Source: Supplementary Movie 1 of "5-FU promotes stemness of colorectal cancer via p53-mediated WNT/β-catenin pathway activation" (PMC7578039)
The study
The authors grow organoids from intestinal tumours of mice, and also use human colorectal cancer cells and patient-derived cultures, to test how the chemotherapy drug 5-FU affects cancer stem cells and the signalling that controls them.

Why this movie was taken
It is the untreated control for a time course of Lgr5 expression in tumour organoids; a companion movie shows organoids given 5-FU. The organoids come from small intestinal tumours of Apc Min/+ / Lgr5 EGFP mice and are grown in Matrigel. Green is GFP reporting Lgr5, used as a marker of cancer stem cells; it is overlaid on a grey transmitted-light image. Single panel, no drug. The recording covers 48 h; the frame interval is not stated, and no clock or scale bar is visible in the frames supplied. Many frames in the file are repeats (about 122 distinct of 2180).

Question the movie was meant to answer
Without drug, how do organoid size and the strength and location of the Lgr5 (GFP) signal behave over 48 h?

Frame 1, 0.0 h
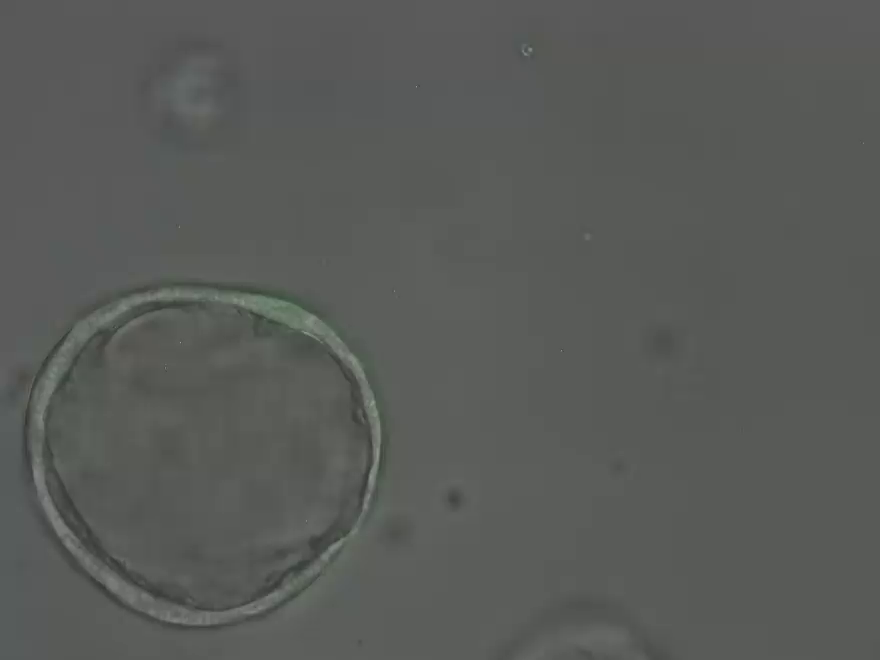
This tumour organoid is a hollow sphere of intestinal epithelium around a fluid-filled lumen, its basal side presumably facing the Matrigel and its apical side the lumen. In Apc Min/+ adenomas, tumour cells typically lose the remaining Apc allele, so β-catenin escapes destruction and drives Wnt target genes without much outside Wnt. Such organoids usually grow as cysts rather than budding into crypts, expanding by cell division and by ion and water transport into the lumen. Lgr5 is itself a Wnt target, so GFP reports cells in a stem-like, Wnt-high state. With no drug present, the movie asks how growth and that state behave on their own.

The organoid begins as an intact, well-inflated cyst, with a continuous smooth wall and a wide, fairly clear lumen. Its cells are uneven in height: the wall is thicker in some arcs and stretched thin in others. Lgr5-GFP is weak and mostly confined to one thickened arc, with only a faint trace along the neighbouring thinner wall, so few cells in this plane report strong Lgr5 expression. The cells without signal may be more differentiated, but this knock-in reporter is often silenced mosaically, so they could also be unreported stem cells. Ragged material lining the lumen is probably shed cells or mucus.

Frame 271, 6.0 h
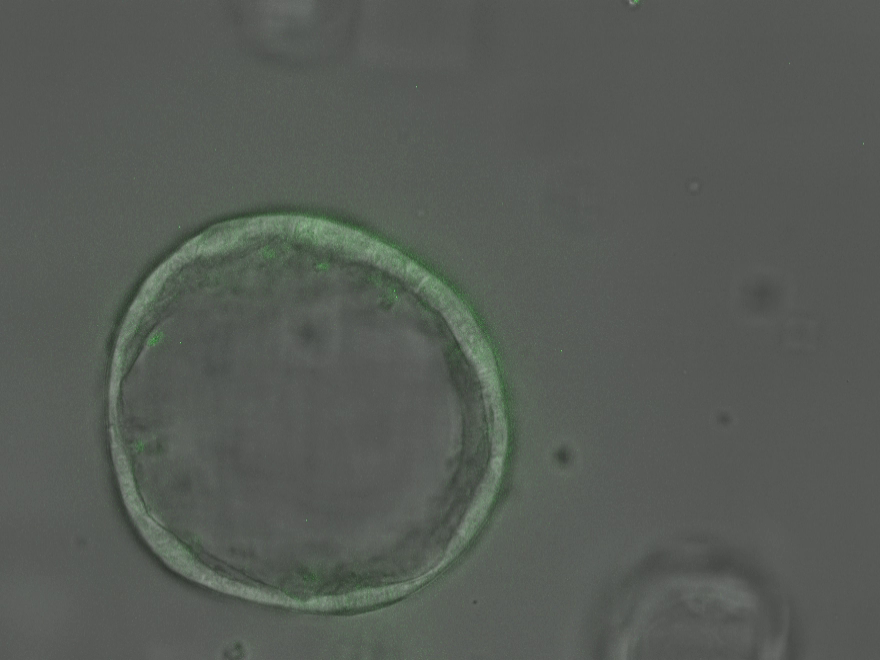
The whole epithelium is already rotating while the organoid grows, and the rotation is fast. From about 3 h the thickest, Lgr5-brightest arc moves steadily in one sense all the way round the cyst, roughly one full turn in under 3 h (about 120–135° per hour), and a GFP-positive clump on the luminal face travels with it. Particles in the gel do not orbit, so the tissue turns relative to the matrix. The changing place of the bright arc is therefore mostly the same cells being carried around, not expression switching on and off. Chick intestinal organoids also commonly rotate in Matrigel (PMC6514079); the motor is not visible here, but is probably cells crawling along their basement membrane.

The cyst also inflates. Its diameter rises by about 12–17% over 6 h and its outline stays rounded and closed; in a sphere cut through the same plane, that would be roughly a 50% gain in volume. Fluid pressure alone should thin the epithelium, yet the wall remains at least as thick over much of its circumference, which suggests new cell mass, although no divisions are resolved.

Lgr5-GFP spans more of the wall than at the start, but the signal nearly disappears across the field at 3 h and the background rises too, so stronger expression is not established. Bright luminal clumps could be shed Lgr5 cells or autofluorescent debris; a particle outside the organoid glows similarly.

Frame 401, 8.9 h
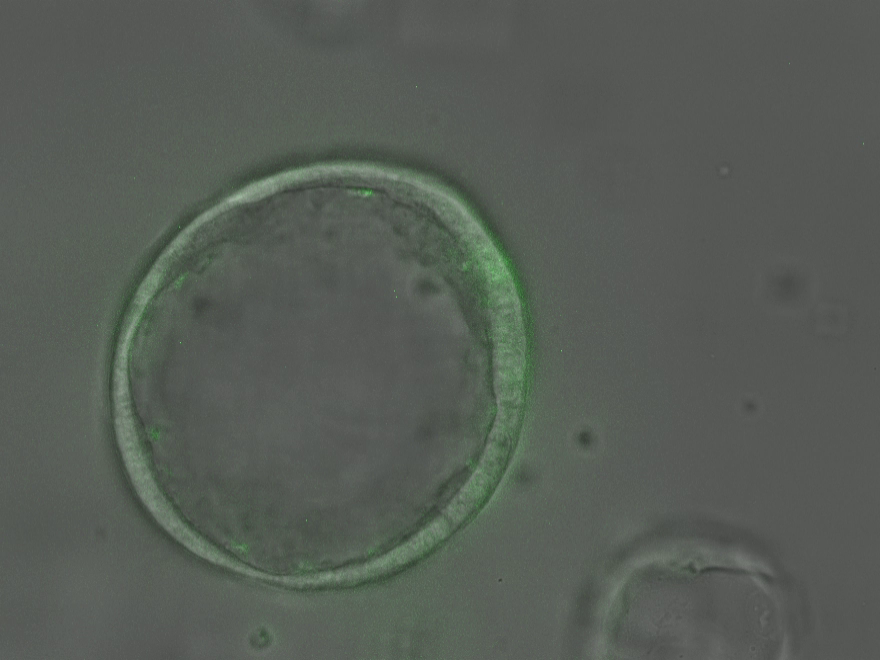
The epithelium keeps rotating as one sheet but slows abruptly at about 8 h. Until then the thick, Lgr5-bright arc and the GFP-positive luminal clump beside it still travel at roughly 110–120° per hour; over the last hour they cover only about 50–60° per hour, adding up to three-quarters of a turn in about 3 h. Nearby particles in the gel do not orbit. In other epithelial cysts, such rotation comes from cells crawling collectively along the basement membrane, using actin-based protrusions; if that is the motor here, its traction or its coordination has probably dropped within an hour or less. The clump keeps pace with the wall throughout, so it is probably attached to it.

The Lgr5-high patch still looks like a lasting group of cells carried around, not expression switching on and off between sites. It stays brighter than most of the wall, but its intensity varies too much to show a rise. The organoid also gains about 5–6% in diameter, continuing its growth while its wall stays closed, so the slowing does not coincide with a halt in growth.

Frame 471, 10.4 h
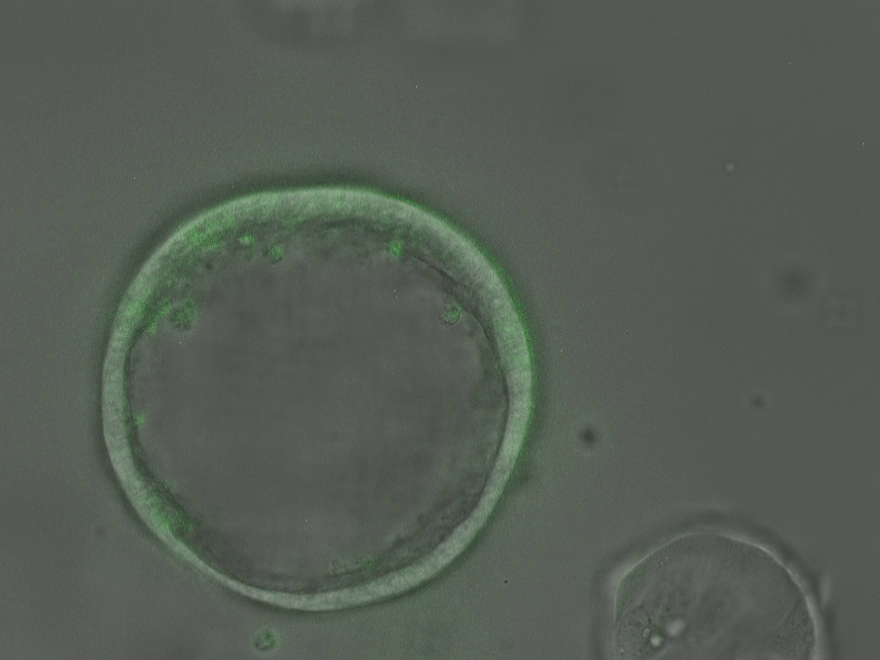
The epithelium keeps rotating in the same direction as one coherent sheet, at the lower pace it dropped to at about 8 h. The Lgr5-bright thick arc and the luminal bodies travel roughly a quarter-turn, at about 50–65° per hour depending on where along the wall they are followed. Since the arc keeps its bright patch on the way, this supports a persistent group of Lgr5-high cells rather than expression jumping between sites. Diameter gains only about 1%, within measurement error, so rotation continues without clear growth over this interval.

Several rounded, roughly cell-sized bodies now stand out on the luminal face, some GFP-positive, and they orbit with the wall. They are probably cells extruded apically and still stuck to the epithelium or its mucus, as intestinal epithelium disposes of excess or dying cells; no extrusion is caught here. GFP is long-lived, so a shed cell could glow after Lgr5 transcription stops, and dying cells autofluoresce. These spots should therefore not be counted as stem cells. The clump gains signal as it sharpens into focus, so that is not evidence of induction.

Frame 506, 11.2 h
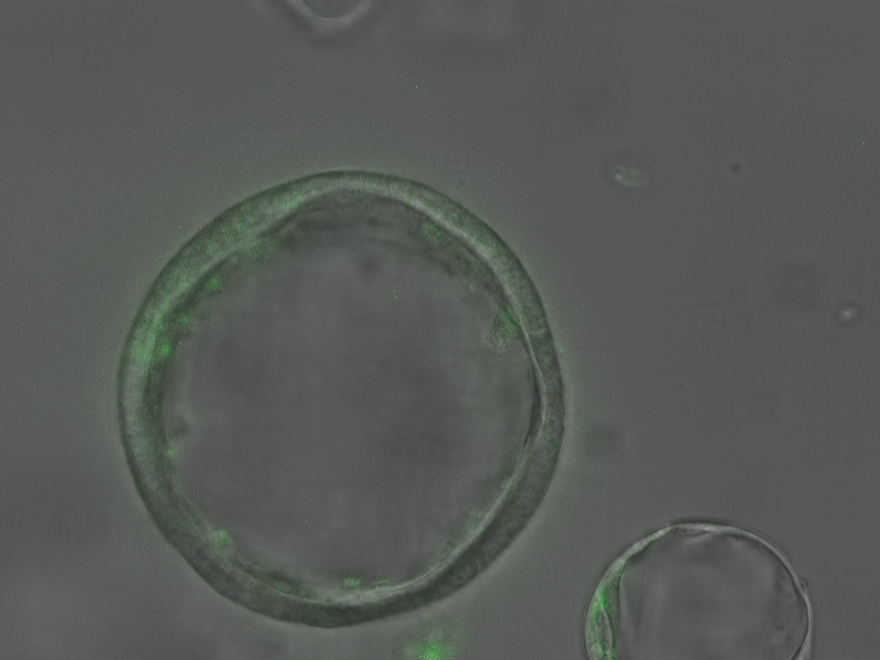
The epithelium is still rotating as one sheet in the same direction, probably more slowly. By 10.8 h, luminal bodies on opposite sides of the cyst have both advanced about 18°, while outside particles barely move and diameter stays flat. The Lgr5-bright thick arc travels with them, further supporting a persistent patch rather than switching expression.

At 11.2 h, surrounding particles and the neighbouring organoid abruptly change focus and position, so the imaging plane has probably been reset. The apparent 4–7% diameter gain may therefore be a cut nearer the cyst's equator, and the weaker GFP haze is not evidence of Lgr5 loss. The wall is still closed and strongest GFP still sits in the thick arc, but luminal bodies cannot be matched across the jump.

The neighbouring cyst shows a GFP-positive patch in its wall from 10.8 h, before the reset. Its sudden appearance fits Lgr5-high cells being carried into view, probably by rotation, better than induction.

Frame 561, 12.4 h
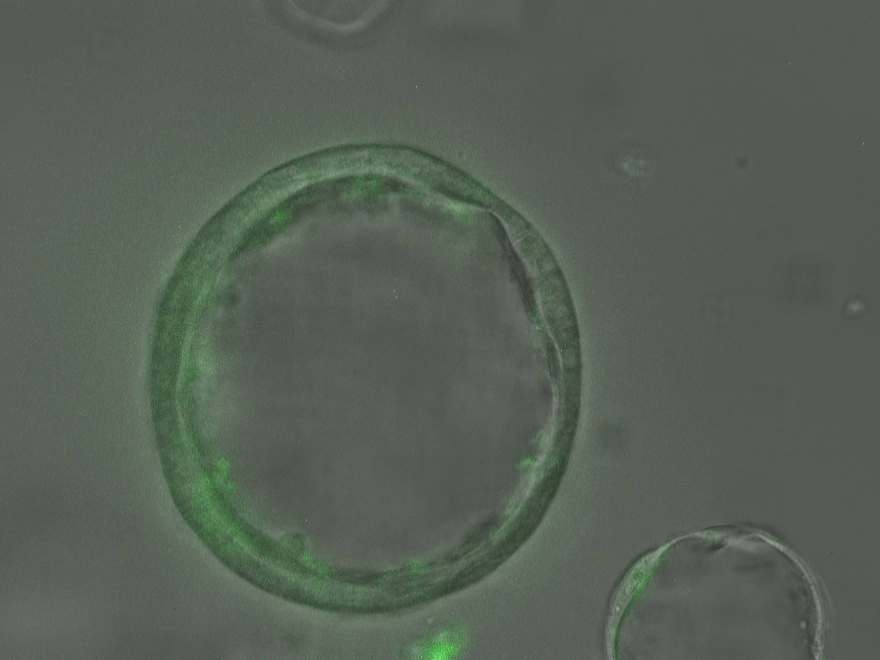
The epithelium continues to rotate as one sheet, now at roughly 45–50° per hour, matching the slowed pace before the focal reset. Two luminal bodies and the Lgr5-bright arc each advance about 55–60° in 1.2 h, while particles in the gel shift only slightly. The same patch therefore persists through the turn, probably as a stable group of cells propelled by collective crawling.

Mean diameter is essentially unchanged, though the cyst is slightly less round. A shallow dent and a thin refractile fold travel with the wall, so they are probably local features of the epithelium, such as stretched cells or lifting mucus, rather than collapse; the wall remains closed.

GFP recovers from its dip at 11.2 h, but the background and an outside particle brighten too, so Lgr5 induction is not shown. In the neighbouring cyst, one GFP patch leaves view and another appears, which fits rotation there as well.

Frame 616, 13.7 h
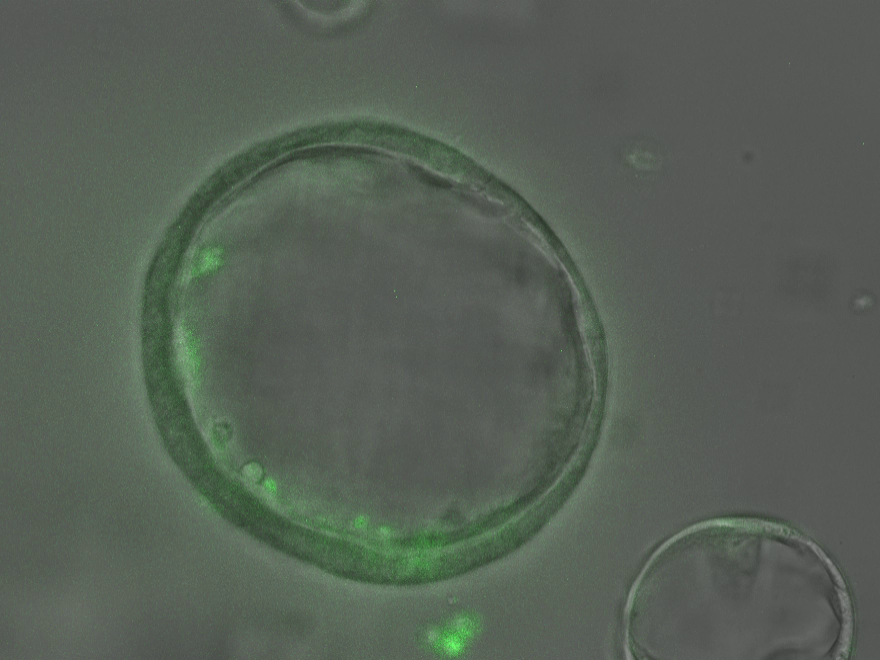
The epithelium goes on turning as one sheet in the same direction, at roughly 40–45° per hour, similar to or slightly below the previous pace. Lgr5-GFP-positive bodies on the luminal face near the top and lower side of the cyst advance together with the Lgr5-bright wall patch, which has gone about 60° around and still sits in the thick arc. This strengthens the case for a stable group of Lgr5-high cells carried by collective crawling.

The cyst also gains about 3–4% in mean diameter, gradually, and the earlier fold travels with the wall while lying flatter against it. Renewed filling of the lumen could stretch the sheet this way, and one arc is now notably thin, but the neighbour widens similarly, so a small focal change could contribute.

A vague dark luminal body sharpens into a round, cell-sized outline, with a second beside it. These are probably shed cells coming into focus, not fresh extrusion. In the neighbour, the GFP patch leaves view again.

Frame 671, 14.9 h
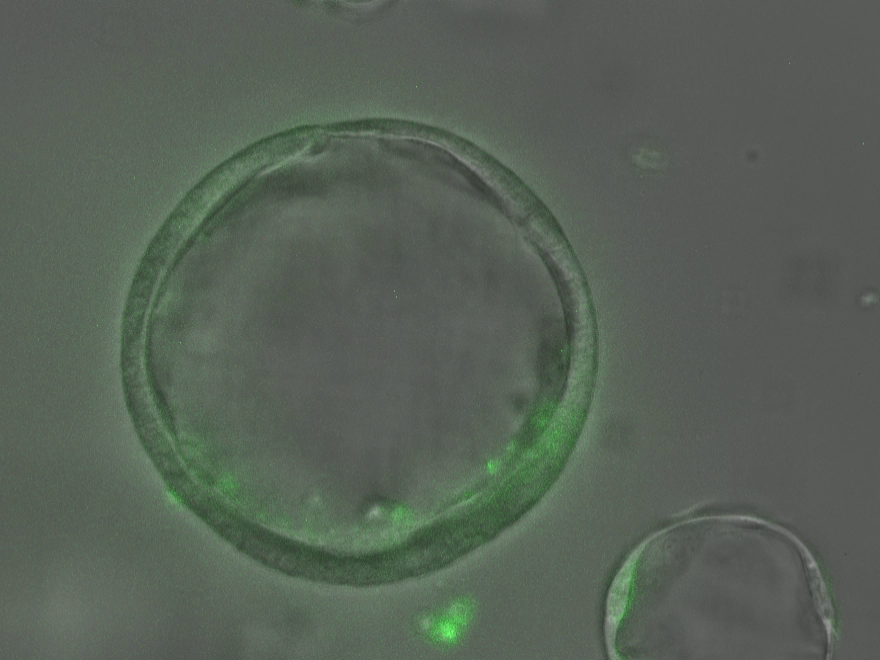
The epithelium keeps turning as one sheet in the same direction and at almost the same pace, about 40–45° per hour. The refractile luminal body with its GFP-positive companion, a second pair of GFP spots and the Lgr5-bright wall patch all advance about 50–55°, so the patch remains on the same thick stretch of wall. The thin arc moves around with them, making it a lasting regional difference in cell height rather than newly stretched tissue. Steady collective crawling is probably still the motor.

Mean diameter rises only about 1–2%, within error, although the cyst becomes rounder, as expected if luminal pressure holds a closed wall taut. Lgr5-GFP looks weaker trailing behind the patch, where luminal clumps fade as their outlines blur, so they are probably leaving focus rather than losing expression.

A small GFP spot at the basal edge stays almost still while the wall passes it, so it is probably matrix debris. In the neighbour, a GFP patch re-enters its wall, again fitting rotation.

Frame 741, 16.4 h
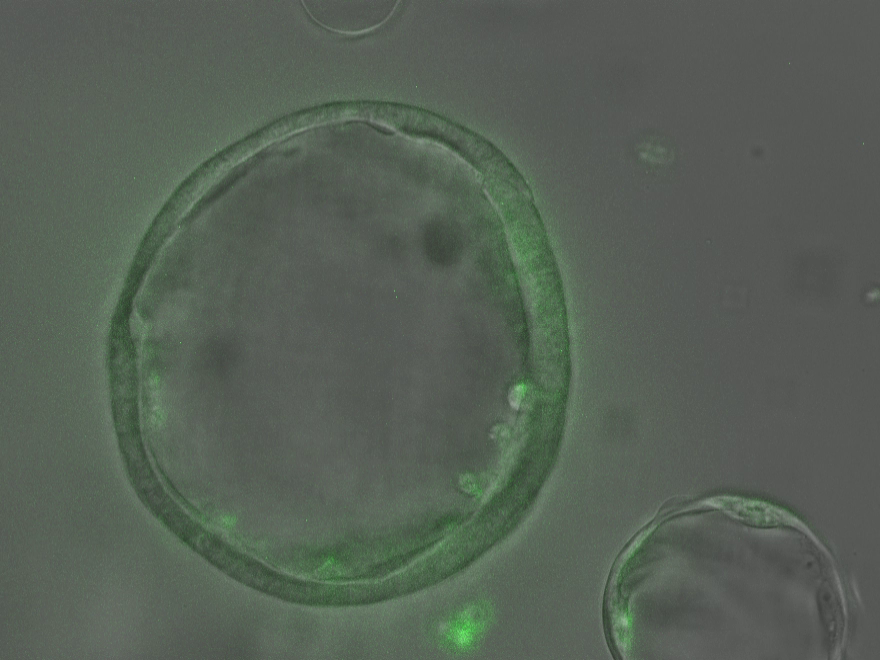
The epithelium keeps rotating as one sheet in the same direction, at about 35–45° per hour. The Lgr5-bright wall patch, the chain of luminal bodies and the notch in the opposite wall each advance 50–70°, so the patch is still being carried on its thick arc. Its GFP looks broader but no stronger, so the Lgr5-high state appears maintained without clear induction.

The cyst is also losing its roundness, mainly after 15.4 h: it lengthens about 8% in one axis and narrows about 3%. The wall flattens along the thick Lgr5-bright arc, perhaps because taller cells resist bending, though uneven matrix resistance could do the same. Mean diameter gains only 2–3%, and the wall stays closed.

The leading GFP-positive luminal body sharpens into a rounded outline, probably an already shed cell entering focus. In the neighbour, a GFP-positive cluster of rounded cells moves around the wall much faster, suggesting that the smaller cyst turns more quickly.

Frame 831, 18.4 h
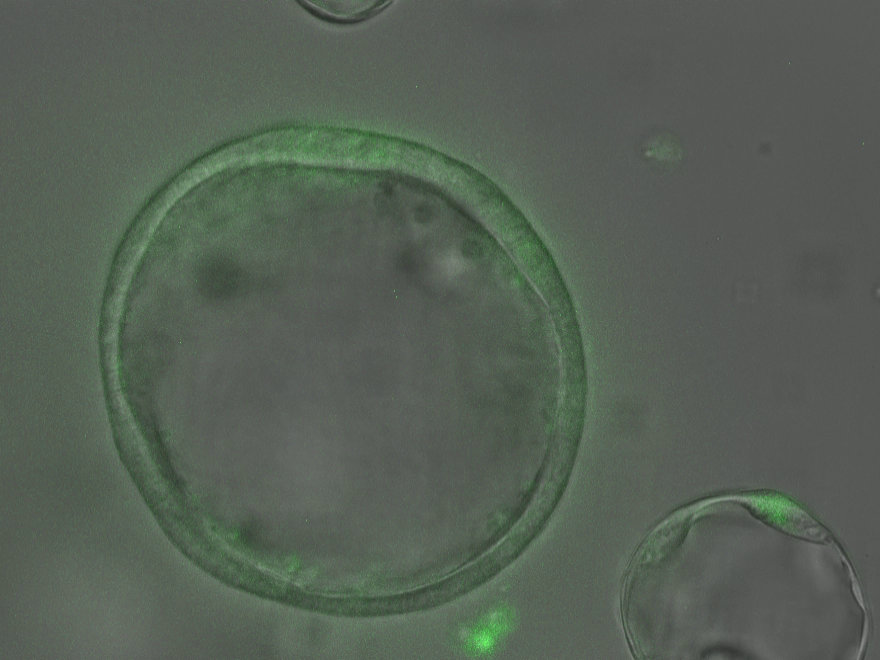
The epithelium keeps rotating as one sheet at about 40–45° per hour, a pace it has held since roughly 13 h, so the collective crawling that probably drives it is steady. The Lgr5-bright thick arc and the luminal bodies each advance 80–90°. A blurred dark body overlying the lumen turns about 95°, suggesting that wall above or below the focal plane moves with the equator.

The flattened side travels with the thick arc, passing through an angular stage near 17.8 h before the cyst rounds up. This weakens the earlier idea of uneven matrix resistance and favours a mechanical property of the tissue itself, probably stiffer, taller cells. Mean diameter rises only about 1%, so net growth is not resolved.

Lgr5-GFP remains diffuse and no clearly stronger in the patch. The attached bodies darken and blur, probably by changing focus. In the neighbour, GFP-positive thickened cells leave the plane by 17.4 h and similar ones reappear by 17.8 h, again suggesting faster rotation.

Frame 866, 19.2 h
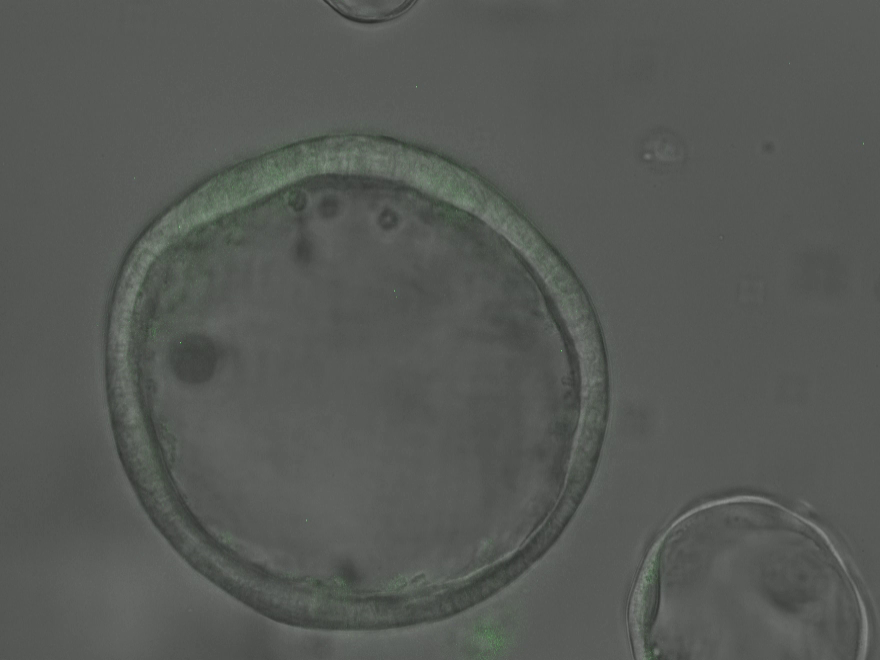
The epithelium keeps turning as one sheet in the same direction: the luminal bodies advance about 30–35° in 0.8 h, roughly 40° per hour, while gel particles stay nearly still. The steady pace suggests the probable crawling motor is unchanged.

The Lgr5-bright patch is carried on its thick arc until 19.1 h, then GFP drops abruptly at 19.2 h. Background, neighbour and outside particle dim too, as in the earlier dips at 3 h and 11.2 h, so this is almost certainly an acquisition change, not Lgr5 loss.

The wall comes into sharper focus, showing fine radial striations probably marking the borders of tall columnar cells. The thick arc becomes straighter and meets the thinner wall at a bend, supporting stiffer, taller tissue there. The large dark body sharpens into a round outline, perhaps a shed-cell clump, while the smaller bodies remain near the apical face. Mean diameter rises only about 2%, so growth is not resolved.

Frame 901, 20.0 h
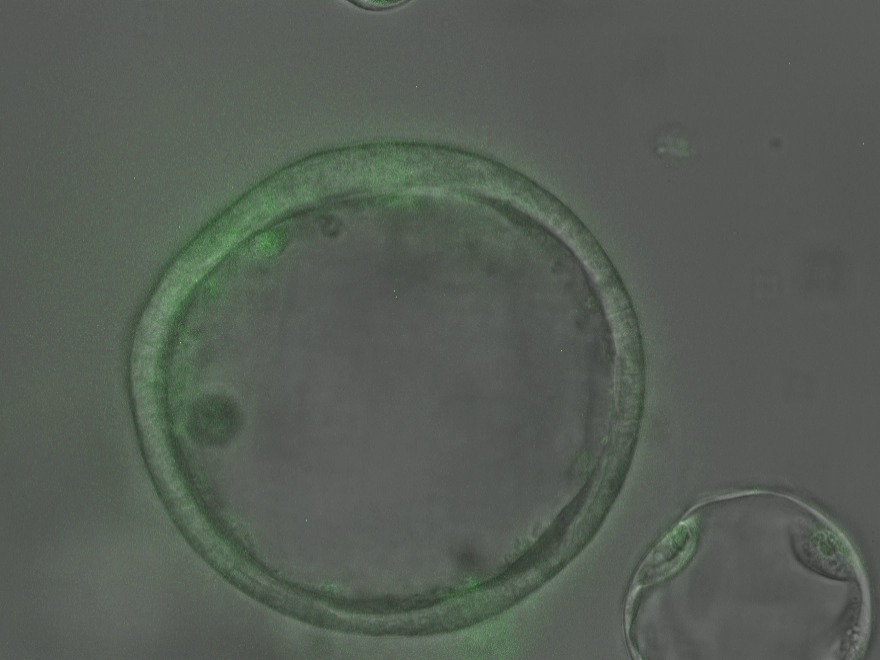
The epithelium continues to rotate as one sheet: luminal bodies on opposite sides both advance about 30° in 0.8 h, close to the earlier 40° per hour. The large dark body moves only about 20°, so it may be loosely held or free in lumen fluid and dragged along.

Lgr5-GFP returns in the same thick arc by 19.7 h. Background and the outside particle brighten too, supporting an acquisition dip at 19.2 h rather than Lgr5 loss and recovery.

A blurred streak sharpens at 19.7 h into a teardrop-shaped body whose neck points toward the epithelium, probably a shed cell tethered by mucus or membrane. It is out of view by 20.0 h, while a GFP-positive granular body appears nearby, probably a neighbouring luminal body entering focus.

The bend at the thick arc's edge sharpens, then smooths by 20.0 h, so the wall flexes without opening. Diameter is essentially unchanged. In the neighbour, two bulging GFP-positive cell clusters come into view, joined by very thin wall, so its Lgr5 signal is also patchy.

